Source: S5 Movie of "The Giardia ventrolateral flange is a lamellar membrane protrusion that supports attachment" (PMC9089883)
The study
The authors look at the ventrolateral flange, a thin, flexible membrane sheet around the ventro-lateral edge of Giardia trophozoites (the form that colonizes the intestine). They deplete proteins that may be part of it, including one they named Flangin, and examine flange shape, cell division and attachment.

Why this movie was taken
It is the knockdown half of a pair; S4 Movie shows cells given a control morpholino. Here the trophozoites were treated with a translation-blocking morpholino against Flangin, with analysis about 24 h later. Imaging is DIC (transmitted light, greyscale), with no fluorescent marker. Single panel with several cells in view; the caption refers to one cell, but no mark shows which. The printed clock runs from -824 to 69 sec over 129 frames, about 7 s apart on average; what time zero marks is not stated. No scale bar is visible.

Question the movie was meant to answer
In a Flangin-depleted cell, what does the flange look like over time around division, and how does division proceed?

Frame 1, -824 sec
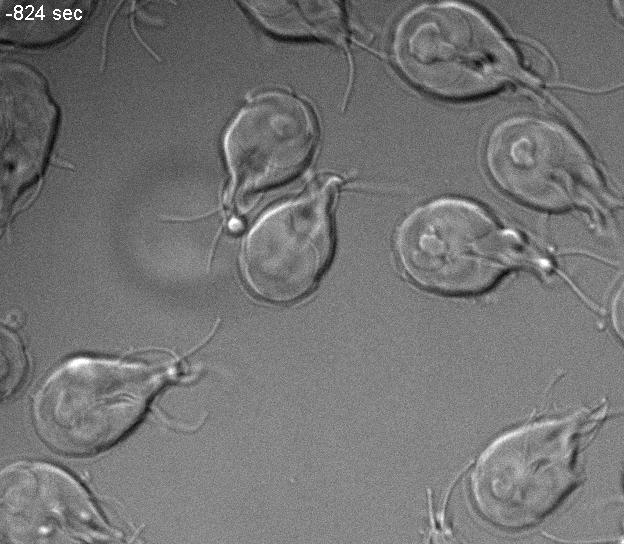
These are *Giardia lamblia* trophozoites, flat, pear-shaped parasites that hold onto surfaces with a rigid, microtubule-based ventral disc while four pairs of flagella move fluid and steer the cell. The ventrolateral flange extends beyond the disc as a thin, flexible membrane skirt, thought to help the cell seal or conform to a surface. Division rebuilds much of this: in other work, the parental disc is dismantled, two daughter discs form, and cytokinesis proceeds without myosin, helped by flagellar force and membrane delivery. Blocking Flangin translation asks whether the flange can be built or maintained without this protein, and whether division still completes.

At this point no cell shows a cleavage furrow, so no cytokinesis is visible. Most trophozoites lie flat, with rounded anteriors, tapered tails and spread flagella; the rounded central structure in several is probably the disc's bare area. They look attached, though one frame cannot prove it. A narrow rim still borders parts of some cells, including the one with the prominent bare area right of the central pair, so some flange may persist, although DIC edge contrast can mimic a thin rim. The touching central pair have separate bodies and could be neighbours or recent daughters.

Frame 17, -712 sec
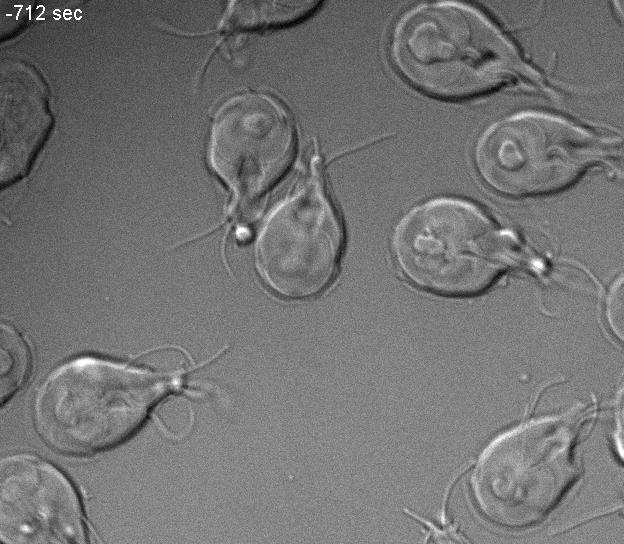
The trophozoites are holding on and steering rather than dividing: no furrow appears in this interval of nearly two minutes. Most bodies keep their places while their flagella change posture, which strengthens the case for attachment, probably by the ventral disc.

The lower cell of the central pair pivots almost in place by about 25-30 degrees, swinging its tail up alongside its neighbour's flank, mainly after about -768 sec. The upper cell turns more modestly. The pivot opens a gap between the lower cell's body and its neighbour's tail with no obvious cytoplasmic bridge, and the two lie head-to-tail rather than joined at their tails, which favours two contacting neighbours over daughters still being cut apart. Flagellar force probably turns each cell about a disc whose grip allows slippage. The trophozoite above the cell with the two bright spots at its tail also rotates its posterior.

A thin rim still borders several anteriors, including the upper cell's, so there is no visible progressive flange loss on this timescale; residual Flangin or a partial flange could explain it.

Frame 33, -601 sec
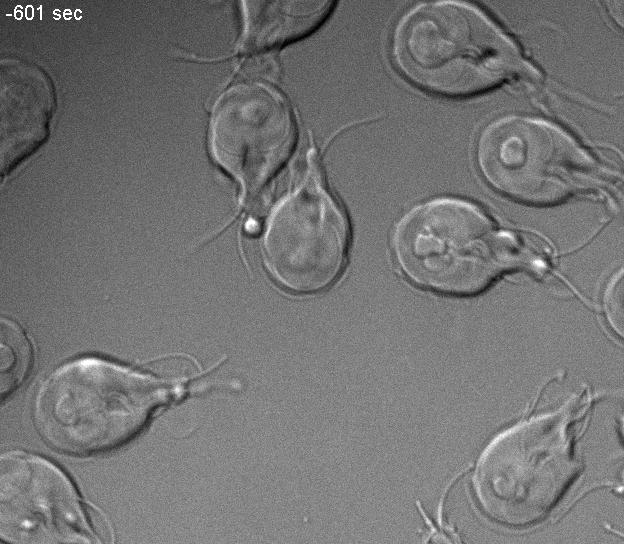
The trophozoites remain in an attached, interphase-like state: none shows a furrow or a second disc, and most bodies hold station while their flagella keep changing posture. That sustained grip suggests the disc can work with Flangin depleted, though how much protein remains is unknown.

The main movement is by the cell above the central pair. It shifts and turns until, by about -657 sec, its posterior flagella overlap the upper pair member's anterior and stay there. This is probably a chance contact made by flagellar steering. The central pair shifts only slightly and keeps its head-to-tail arrangement, still with no visible bridge.

In the cell with two bright spots at its tail, the irregular central structure becomes slightly broader. Membrane in the disc's bare area may be deforming, but a small focus change could look similar, and this is not evidence of disc disassembly. A thin, uneven rim persists around its anterior, so some flange-like membrane probably remains.

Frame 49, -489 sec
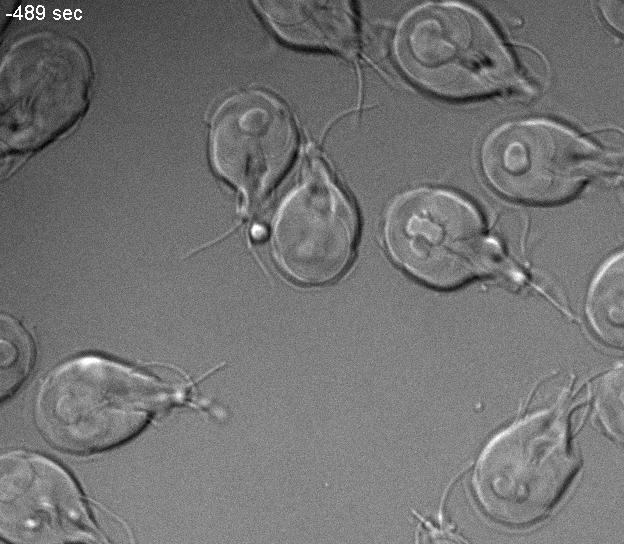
The trophozoites are still steering on their discs, and none has a furrow or a second disc. The cell above the central pair holds its overlap with the upper member until about -524 sec, then swings its tail across that cell's anterior and pulls clear by -489 sec. The two part with no visible tether, which supports a chance contact rather than a link between daughters.

The cell with two bright spots at its tail stays nearly still until about -510 sec, then quickly pivots, swinging its posterior away from the neighbour with the prominent bare area. Flagellar force probably overcame local disc grip without full detachment.

Its irregular central structure turns with the body and keeps a lobed, scalloped outline, so it belongs to the cell. The lobes become broader and better defined before the pivot, making membrane remodelling in the bare area more plausible than a focus change alone. A thin, uneven rim still follows its anterior, so no further flange loss is evident.

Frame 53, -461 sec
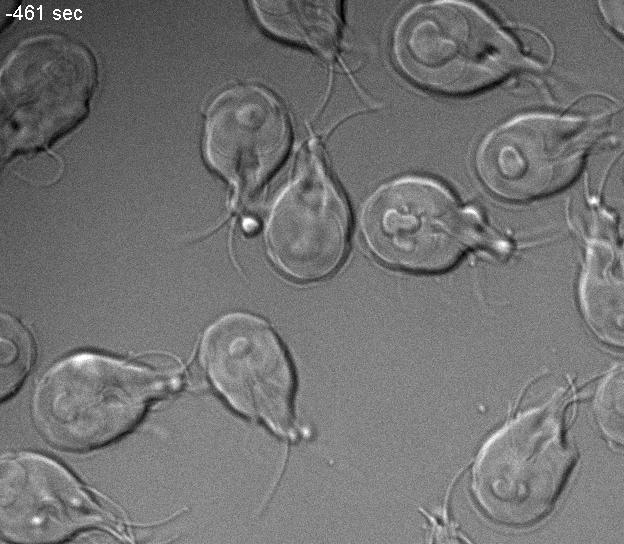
The trophozoites remain undivided, with no furrow or second disc, but one shows that the population includes swimmers. Absent at -468 sec, a trophozoite lies flat in the open space beside the tail of its lower-left neighbour by -461 sec. It probably swam in from above or outside the field, since division could not produce a whole, separate cell within 7 s. Whether its disc has gripped needs later frames; if it stays put, Flangin-depleted cells can still land and attach.

The cell with two bright spots at its tail reverses its earlier pivot, mostly by -475 sec, swinging its posterior back toward the neighbour with the prominent bare area while its body glides toward the central pair. The disc therefore probably slides under flagellar thrust. Its lobed central structure travels with it, essentially unchanged. The cell at the right edge also pivots its tail into view, mainly after -475 sec. Narrow rims persist around several anteriors, so flange loss is still not evident.

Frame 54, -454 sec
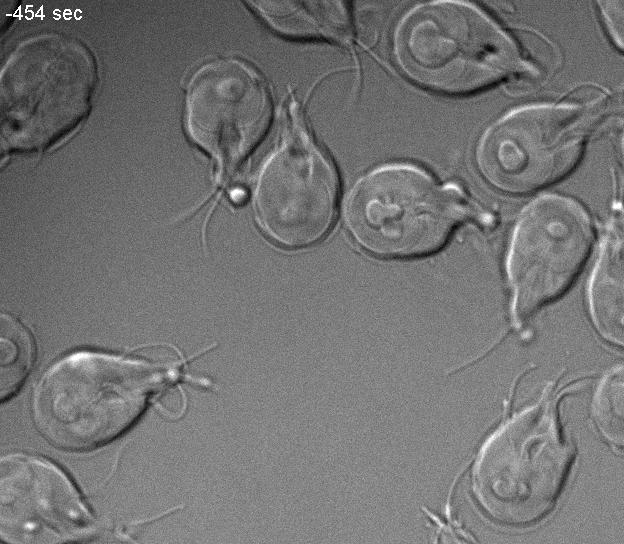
The trophozoite that had just appeared does not settle. Within 7 s it has left its spot beside the lower-left cell, and a similar one, with one small oval bare area and a bright spot at its tail, lies wedged between the cell with the prominent bare area and the right-edge cell. This is probably the same parasite swimming about two to three body lengths, though one leaving and another arriving would look alike. Its earlier stop was not lasting attachment.

The central pair and the cell with two bright spots shift together, away from the open space, and the right-edge cell moves the opposite way, while the bare-area cell and lower-left cells barely move. Stage drift would not do this, so the swimmer probably shoved them by contact or flow. They stay flat and keep their arrangement, suggesting discs that slip without releasing fully.

The lobed central structure travels with its cell, little changed. Rims persist, and no cell shows a furrow.

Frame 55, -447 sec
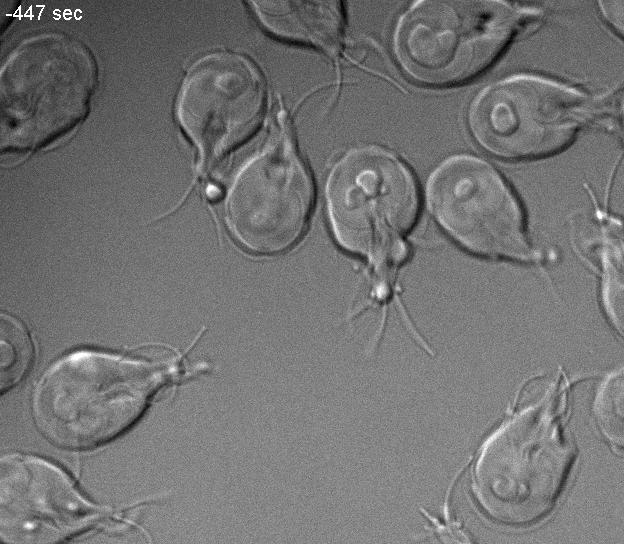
The newcomer has slowed from swimming to pushing along the surface among its neighbours. It keeps its small oval bare area and the bright spot at its tail, but it glides less than a body length toward the cell with two bright spots and swings its tail round. Its disc may be starting to engage, though it is clearly not anchored.

The two-spot cell makes about a quarter turn, its tail swinging into the open space while the disc region moves far less. Flagellar thrust and the newcomer's push probably combined to pivot it on a slipping disc. The bare-area cell, which barely moved before, now slides away from the newcomer, and the central pair moves aside together.

The lobed structure turns with its cell. Its front lobe looks rounder and its rear lobe fainter, but DIC contrast depends on orientation, so remodelling is uncertain. The bulge beside its tail persists. Anterior rims remain, and no furrow appears.

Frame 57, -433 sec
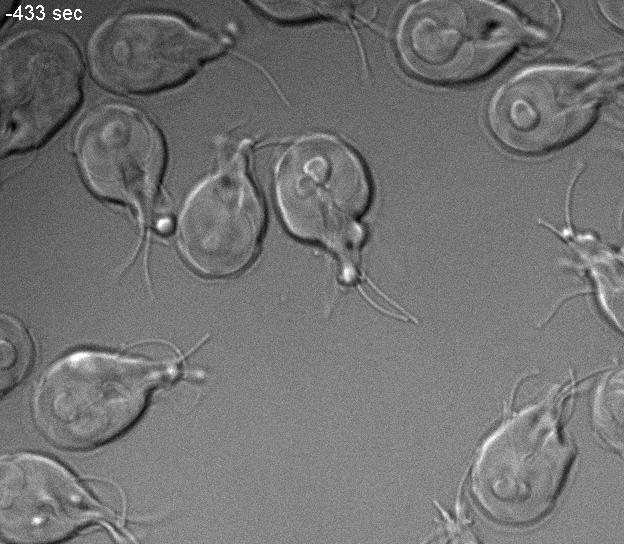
The newcomer resumes swimming before its disc secures a lasting hold. By -440 sec it has pushed between the two-spot cell and the bare-area cell, which slides aside. By -433 sec a trophozoite with the same small oval bare area, tail spot and trailing flagellum lies beside the left-edge cell, more than two body lengths ahead in the direction its anterior pointed. It is probably the same parasite, driven by its flagella.

The upper cell of the central pair moves nearly a body length, while its partner and the two-spot cell shift less, so contact or flow probably dislodged them unequally. They stay flat, consistent with slipping discs, though brief release is possible. The pair separates with no visible bridge, strengthening the case for neighbours over daughters. A bright sphere travels with the upper cell's tail, so it is probably a bleb or adherent particle.

The lobed structure and the bulge beside the two-spot cell's tail persist. Thin rims remain, and no furrow appears.

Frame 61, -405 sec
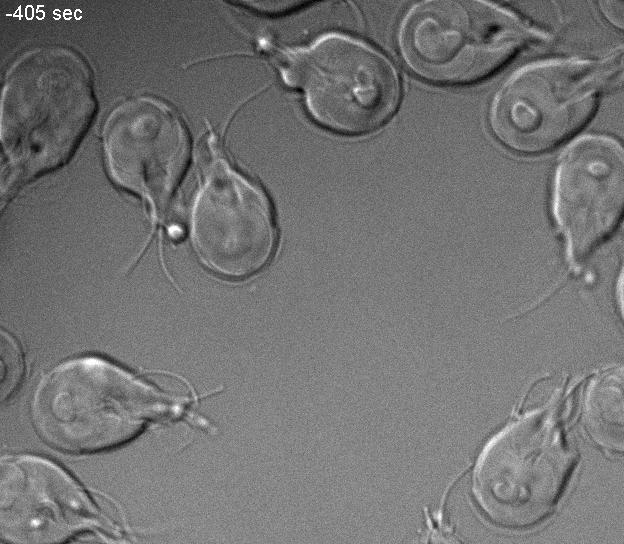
The two-spot cell now glides and turns continuously, the behaviour expected when flagellar thrust drives a disc that skates over the surface. Its tail swings through nearly half a turn in one direction, while its body moves away from the central pair toward the cells with prominent bare areas. It stays flat, so the disc probably holds it close without fixing it. Its two-lobed central structure and tail bulge turn with it, supporting real membrane deformations, though their changing outlines partly reflect orientation.

A swimmer resembling the newcomer leaves the left-edge cell by -426 sec, crosses the open space at -412 sec and lies at the right by -405 sec, where the right-edge cell has been displaced, probably by a push. If it is one parasite, it still has no lasting grip.

The central pair comes back into contact by -412 sec, so their separation was reversible, as expected of neighbours. Thin rims persist, and no furrow appears.

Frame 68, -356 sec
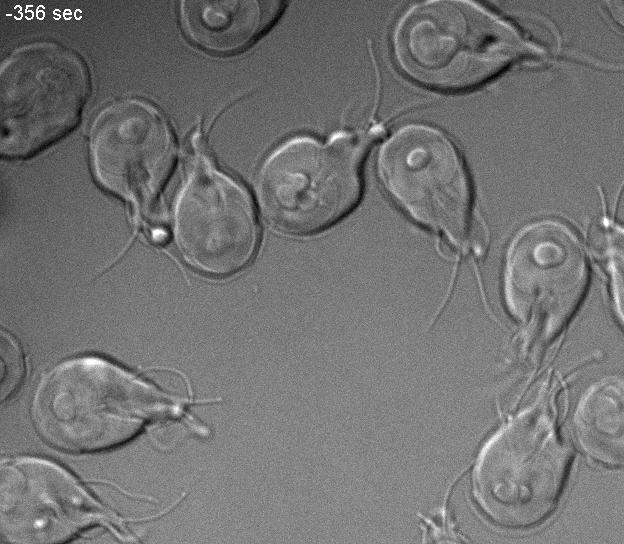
The bare-area cell now travels on its own, so its earlier hold was reversible. It glides forward and curls through a half-turn or more, mostly between -391 and -370 sec. The swimmer with the small oval bare area and tail spot follows a similar curve, then comes head-first against the two-spot cell's tail by -356 sec. The repeated turning in one direction probably reflects asymmetric flagellar thrust near the surface. Both bare areas remain single, smooth ovals, so the discs look intact while the cells move.

The two-spot cell swings its tail through about a quarter turn and glides forward until its side touches the lower cell of the central pair. That pair then shifts together, probably pushed. Its central structure appears three-lobed in several orientations and its tail bulge persists, strengthening the case for real membrane deformation. Trophozoites in the control-morpholino movie carry similar two- and three-lobed central structures, so lobing by itself is no sign of Flangin loss. Thin rims still border several anteriors, and no cell shows a furrow.

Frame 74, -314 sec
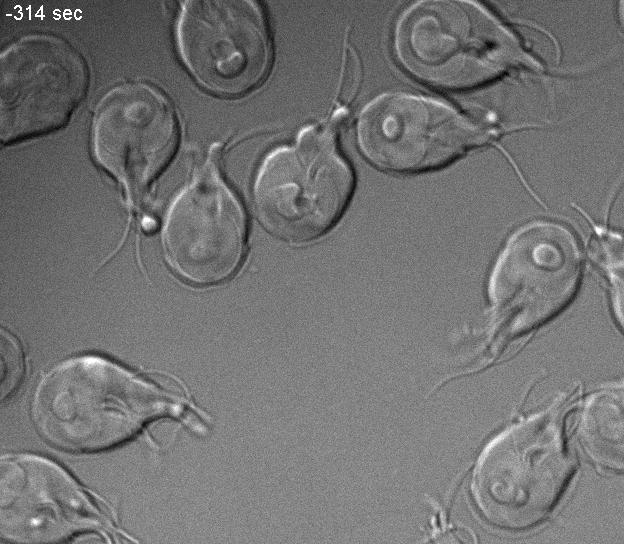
The newcomer now appears to grip: after turning, it holds one spot for about 20 s, the first sign that its disc can engage as well as skate. Still close to the two-spot cell's tail, it swings its own tail one way by -349 sec and then through about a quarter turn the other way by -335 sec, then stops. The round disc outline stays clear around its single oval bare area. The cell with the larger bare area also pivots about its disc, mainly by -342 sec, then steadies. Another trophozoite, tilted on edge, passes between the left-edge cell and the upper pair member at -342 sec and is gone 7 s later, so it probably swam through without attaching.

The two-spot cell's tail bulge grows more prominent as the tail turns slightly. The top-edge cell glides into view with a two-lobed bare area, so lobing is not unique to one cell. Curved lines in the posterior of several cells are probably ventral flagella. Rims persist and no furrow appears.

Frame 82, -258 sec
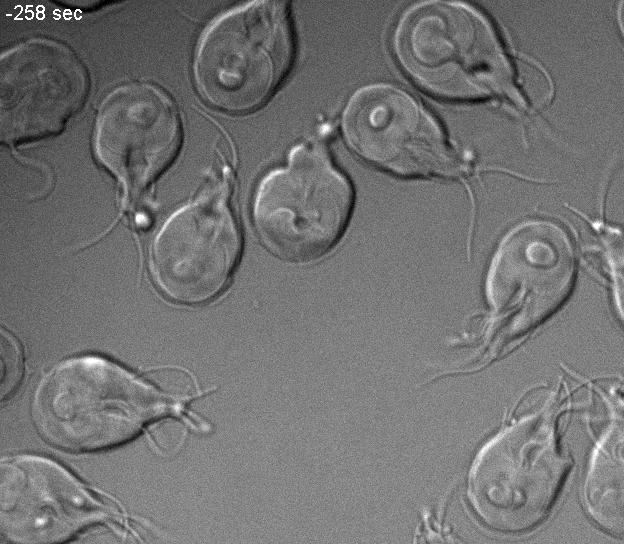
The newcomer's grip now looks sustained: for the whole interval its disc region stays beside the two-spot cell's tail, shifting only slightly, while its own tail swings away by -293 sec, returns by -286 sec and swings out again by -265 sec. Flagellar thrust therefore pivots it on a disc that can stay engaged under Flangin depletion, with its outline still round.

The two-spot cell stays close to one spot, turning a little and edging forward. Its central structure opens into a hooked ridge around a small pit and its tail bulge persists, so the bare-area membrane probably continues to deform. Early disc disassembly for division is possible, but no second disc or furrow supports it.

The lower cell of the central pair slides forward and turns after about -279 sec, opening a gap from the two-spot cell. At the lower right, the edge cell's tail enters view between -286 and -279 sec, probably by a rapid pivot. Thin anterior rims persist.

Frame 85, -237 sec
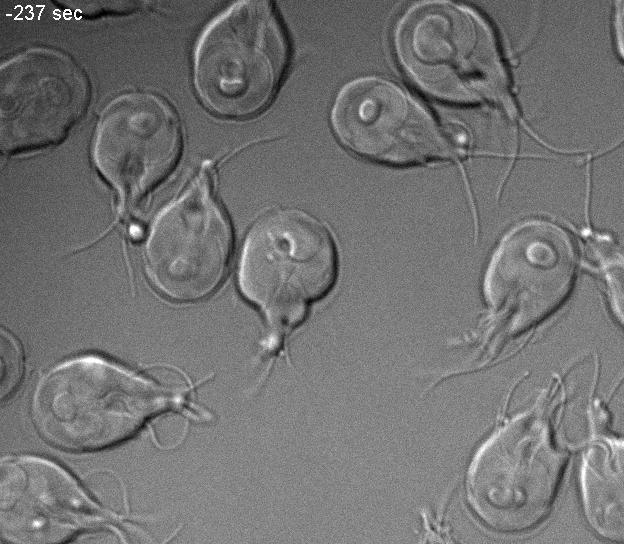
The two-spot cell makes its fastest turn so far, nearly a half-turn in about 14 s, and swings around its own disc. It first slides forward away from the newcomer by -251 sec. Most of the turn follows by -244 sec, and its tail points the opposite way by -237 sec. The pit in its central structure hardly moves during the turn while the posterior sweeps around it, so flagellar thrust probably spins the cell on a disc that stays close to the surface.

The hooked ridge, pit and tail bulge keep their places within the cell through the turn, so orientation-dependent contrast alone cannot explain them. They probably reflect deformed membrane; early disc remodelling remains possible, but no second disc or furrow is visible.

The newcomer swings its tail out and back and slips modestly until it lies against another neighbour, the one with the broad heart-shaped bare area, so its grip resists but does not prevent sliding. Thin rims persist, including around the two-spot cell's anterior.

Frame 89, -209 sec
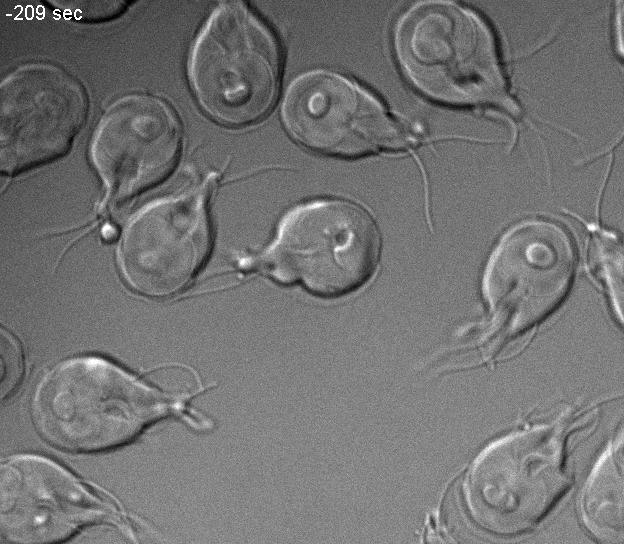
The two-spot cell keeps pivoting and then glides off. Its tail swings through roughly another quarter turn in the same direction, mostly by -230 sec. The cell then turns more slowly and moves forward, away from the lower cell of the central pair. Flagellar thrust is probably moving from spinning the cell to driving it across the surface on a slipping disc. Its hooked ridge and pit turn with it, and the bulge stays on the same side of the tail, set off from the body by a notch. That lasting asymmetry supports a real local deformation. A one-sided notch is not a cleavage furrow, and no second disc appears. A thin rim borders its leading anterior edge, consistent with some remaining flange.

The newcomer's grip gives way again: it leaves the neighbour with the heart-shaped bare area mainly between -230 and -223 sec, then slows beside the top-edge cell. Its oval bare area and round disc outline remain intact, so release or slippage needs no disc breakdown. The lower member of the central pair pivots more gradually.

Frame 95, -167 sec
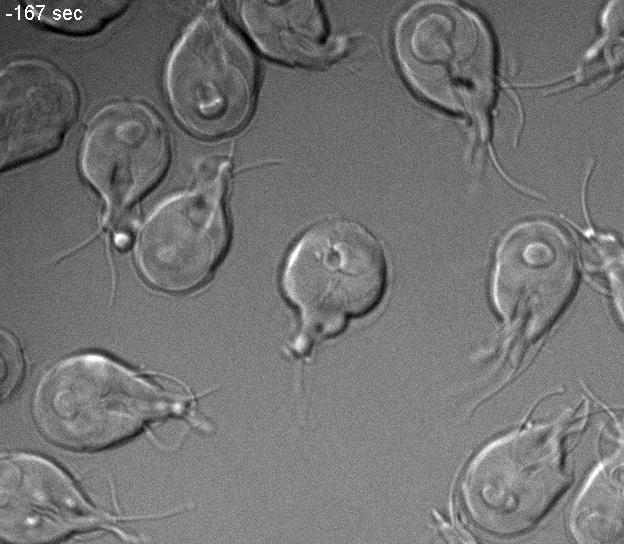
The two-spot cell goes back to spinning almost in place, so the shift from spinning to gliding inferred in the last note was only brief. After a still interval, its tail sweeps through roughly three-quarters of a turn between -202 and -167 sec, with a pause around -188 sec, while its body drifts little. Flagellar thrust is probably turning it on a disc that holds it near the surface but slips.

By -167 sec its body looks rounder behind a short, narrow tail, and notches set off the tail bulge more clearly. Rounding and disc remodelling can accompany division in *Giardia*, so early division is possible. Local membrane deformation or a slight tilt would also fit, as there is still no second disc or cleavage furrow. The central pit persists, and a thin rim still borders the anterior.

The newcomer pivots beside the top-edge cell, then probably slides mostly out of view by -167 sec, showing again that its grip is reversible.

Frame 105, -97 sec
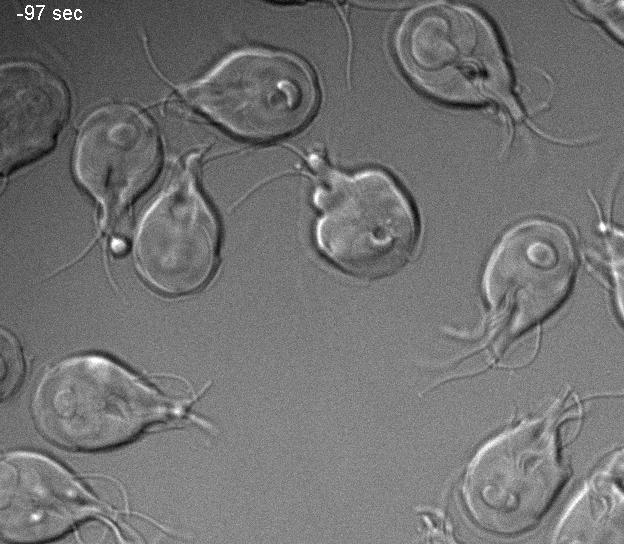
The two-spot cell is now spinning continuously: it makes about one and a third turns in 70 s, all in one direction, while its body drifts by less than one cell length. Its tail sweeps a quarter turn within 7 s at the fastest moments, then the turn slows after -111 sec. Asymmetric flagellar thrust is probably turning it on a disc that stays close to the surface but grips weakly.

The squat body, short tail and notched bulge keep their arrangement through every orientation, so a DIC shadow or momentary tilt no longer explains them well. By -97 sec the posterior shoulders look broader and more angular, while its neighbours stay teardrop-shaped. Pre-division remodelling has become more plausible, though the cell has no clear second disc or furrow, and local membrane deformation remains an alternative. Its central pit and faint anterior rim persist, so some flange-like margin probably remains.

The cell above the central pair also pivots about a quarter turn, mostly after -118 sec.

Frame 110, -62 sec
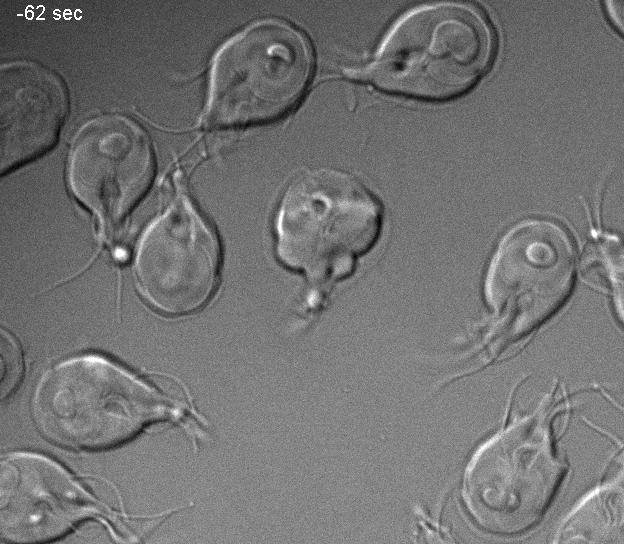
The two-spot cell is still spinning but losing speed, while its body becomes broader and more angular, which keeps early division plausible. Its tail sweeps about 130° in one direction by -83 sec, then takes another 21 s to cover roughly a quarter turn more. The body drifts only slightly toward the central pair, so flagellar thrust is probably turning a disc that slips but stays near the surface.

By -62 sec the body has wide shoulders that pinch abruptly into the tail, with the bulge still in the notch between. Cytoplasm may be redistributing before division, though there is no cleavage furrow or distinct second disc, and the pit remains single. A thin membrane rim now stands clear of the thicker body around the anterior, with small steps along it. Some flange therefore probably persists, possibly unevenly.

The neighbour with the heart-shaped bare area pivots by about a third of a turn, most of it within the 7 s after -83 sec, with its lobed bare area intact. The top-edge cell turns only slightly. Both stay teardrop-shaped, so turning alone does not produce the squat shape.

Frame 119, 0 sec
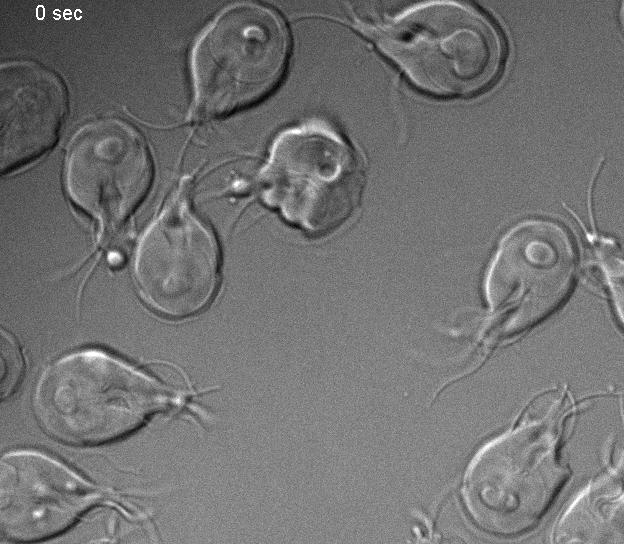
The two-spot cell stops its continuous spin, and its body buckles instead. Its tail makes about a quarter turn between -55 and -41 sec, then stays nearly fixed, so flagellar torque has weakened or the disc region is resisting it better. By 0 sec the body has shifted a little toward the central pair.

A ridge begins to show across the body around -48 sec and is sharp by -34 sec, with the cell held in one pose, and the lobes along the posterior margin deepen by 0 sec. Orientation alone therefore cannot explain the change. Cytoplasm is probably gathering into a thick, uneven mass, leaving a thinner sheet toward the anterior. This could be shape change before division or local cortical collapse. There is still one pit and no clear cleavage furrow. In the control-morpholino cell two rounded disc outlines show at about this clock time, but here no second one can be made out, perhaps because the body is tilted and folded. The rim still borders the anterior but looks wavy and stepped, suggesting that any remaining flange is being folded as the body contracts beneath it.

The top-edge cell pivots modestly, and the other cells keep their teardrop shape.

